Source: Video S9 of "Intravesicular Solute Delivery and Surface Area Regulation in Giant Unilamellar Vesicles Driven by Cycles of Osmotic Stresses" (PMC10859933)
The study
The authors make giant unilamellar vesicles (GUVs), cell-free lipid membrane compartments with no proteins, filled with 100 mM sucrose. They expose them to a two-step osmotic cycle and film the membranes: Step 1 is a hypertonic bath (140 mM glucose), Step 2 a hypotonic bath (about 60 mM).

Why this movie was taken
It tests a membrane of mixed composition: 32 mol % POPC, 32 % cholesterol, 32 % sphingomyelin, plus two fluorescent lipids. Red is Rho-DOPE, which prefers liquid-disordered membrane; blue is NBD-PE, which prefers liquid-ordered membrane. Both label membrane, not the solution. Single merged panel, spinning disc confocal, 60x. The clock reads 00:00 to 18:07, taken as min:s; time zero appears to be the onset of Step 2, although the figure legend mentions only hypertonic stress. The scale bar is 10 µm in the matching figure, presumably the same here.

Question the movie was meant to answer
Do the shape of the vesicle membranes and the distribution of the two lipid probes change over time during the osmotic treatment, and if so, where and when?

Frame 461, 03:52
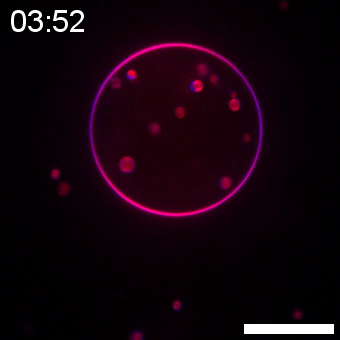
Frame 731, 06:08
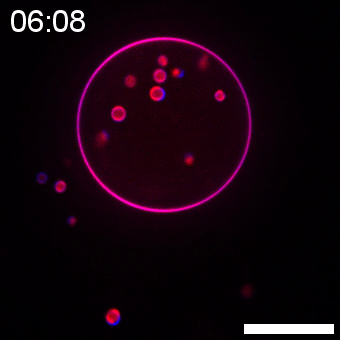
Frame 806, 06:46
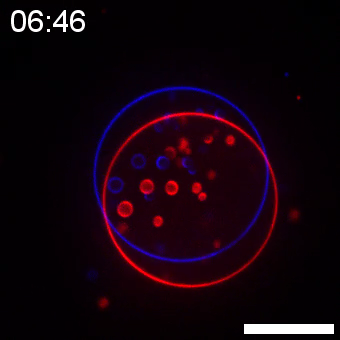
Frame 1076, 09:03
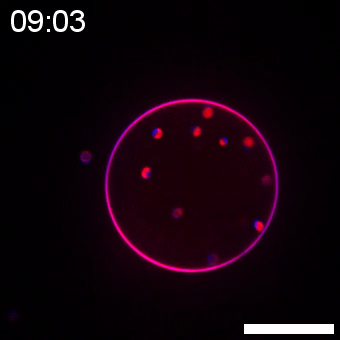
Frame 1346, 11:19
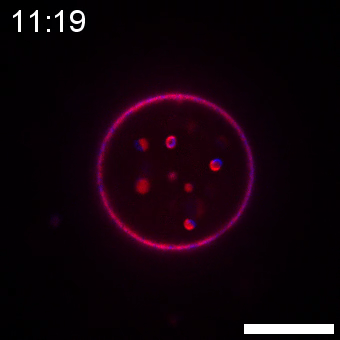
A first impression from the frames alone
Demixing runs from the inside out: enclosed vesicles separate minutes before the membrane around them, and most outside vesicles stay mixed. Seen: from about 05:00 a growing share of inner vesicles carry NBD-PE and Rho-DOPE on unlike halves. The large rim stays smoothly mixed at 10:51. Outside vesicles, which face the bath directly, mostly keep both probes all round. A cooling bath or a bath solute acting from outside would be expected to affect the outside vesicles at least as early. Inference: if inner vesicles formed by inward folding in Step 1, they enclose the 140 mM glucose bath. Leakage from the large vesicle would then dilute the lumen and put the inner vesicles under the strongest tension. Membrane topology would set the order, and nested vesicles would report lumen dilution. The main rival is cumulative light dose, because inner vesicles stay in the illuminated field and outside ones drift through. A few outside vesicles do look two-phased (04:39, 06:08-06:12), so the split is not absolute.

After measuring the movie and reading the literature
Enclosed vesicles demix first; outside ones stay mixed
In one filmed vesicle after bath dilution, small vesicles trapped inside split into two membrane phases from about 3 to 11 minutes, the large membrane followed at about 11 minutes, and most of the small free vesicles passing outside were still mixed late in the film (18 of 21 short tracks after 11 minutes).

The cause cannot be tested here. There is one two-probe movie of Step 2, no low-light or isotonic control, and no outside vesicle could be followed beyond 42 s to equalise light exposure. What follows is about one mother vesicle.

The order is real. Of short tracks inside, 0/25 were split in the first three minutes, 6/37 in the next three, 40/67 at 360-660 s and 76/82 afterwards. Outside the figures were 0/23, 1/11, 1/13 and 3/21. Detection counts agree. The enclosing rim turns from matching to opposed red and blue at about 680-690 s. The contrast holds across thresholds and size bins, but it is weakest for the largest outside vesicles: a quarter to a third of their detections were split, from only three or four tracks per window. Some are truly two-phased. They could be expelled buds, which the authors report in single-lipid vesicles, but I saw no expulsion. No inner track was caught switching (0/82), so the change is seen in the population.

Half of this is in the paper. The authors report the buds first and the mother later, note that tension would predict otherwise, and propose different bud composition. Their 2014 paper already describes a nested daughter demixing before its mother. The outside vesicles are visible in Figure 3a but not discussed; scoring them is what is new.

They are a useful, imperfect comparison. In the first two minutes they have the same probe ratio as the inner vesicles (0.40 and 0.41) and they meet the bath directly, so small size and bath exposure alone do not explain the inner splitting. My leading reading, an inference, is osmotic timing: free vesicles discharge early, while inner ones, which hold Step 1 bath, inflate late as the lumen dilutes. Strongest tension is not supported, and neither tension nor dilution was measured. The mother, in contact with the bath throughout yet mixed for 11 minutes, also sits badly with it.

Two rivals are nearly as likely. Composition may differ: the outside ratio drifts to 0.62 while inside ends at 0.42, through turnover, bleaching or chemistry. Light may act: Video S7, never diluted, forms domains within about a minute of a bleach, on the mother rim first; Figure S6 shows them too. Against a simple light threshold, mother and buds share the field yet separate minutes apart, and rim bleaching is slight.

A low-light repeat, with an unilluminated field imaged at ten minutes, and an isotonic ternary control would separate light from enclosure.

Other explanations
Composition or origin, about 30% (the authors' explanation for buds versus mother). For: outside vesicles need not be buds, and their later probe ratio drifts away from that inside. Against: early ratios are equal, though probe ratio is a weak proxy for lipid composition.
Light dose, about 30%. For: Video S7, Step 1 only, forms domains at about 50-100 s around a bleach, as rim red falls from 112 to about 45; outside vesicles come and go, the longest linked tracks being 42 s outside and 89 s inside, though focus and linking limit both. Against: mother and inner vesicles share the field yet separate minutes apart; rim red in S9 falls only from 194 to 183 by minute 10 (clipped); the rising blue/red ratio outside is what bleaching would give, so outside vesicles may not have been spared light; Fig. 3c, taken as intermittent snapshots, shows a bud with a bright crescent in a uniform mother.
Motion, focus or resolution artefact as the main cause, under 5%: size bins, thresholds and early inner vesicles argue against it, least firmly for the largest vesicles.

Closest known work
PMC10859933 (source, opened): same inner-before-mother order from the same movie; does not score outside vesicles. PMC4197780 (eLife 2014, opened): nearest independent result. Its Fig. 6, read as legend text, has a nested daughter forming domains while its mother is homogeneous, the mother later, attributed to tension; occasional low-dose imaging reproduced the osmotic domains. Differs: 2:2:1 mixture for the nested case, 1 M sucrose, oscillations, and free vesicles that also demix. PMC10058475 and PMC8785185 (not opened, openings only): daughter vesicles and osmotic pressure. Left as new: only the scored outside vesicles of one movie, mostly mixed while enclosed ones split.

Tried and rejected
Shift-tolerant correlation: separates large Janus vesicles but not small ones. Equal-exposure outside vesicles: none linked beyond 42 s. Probe ratio as a light dosimeter: ambiguous, since population turnover and clipping also change it. Catching single inner vesicles in the act: 0 of 82 tracks. Radius as a tension readout: limited by focus changes. Halo from the mother: split share outside is 3% of 38 nearest the rim and 20-24% further out, so not a halo. Open photo-oxidation papers on raft domains: none found by search beyond the citation in PMC4197780.

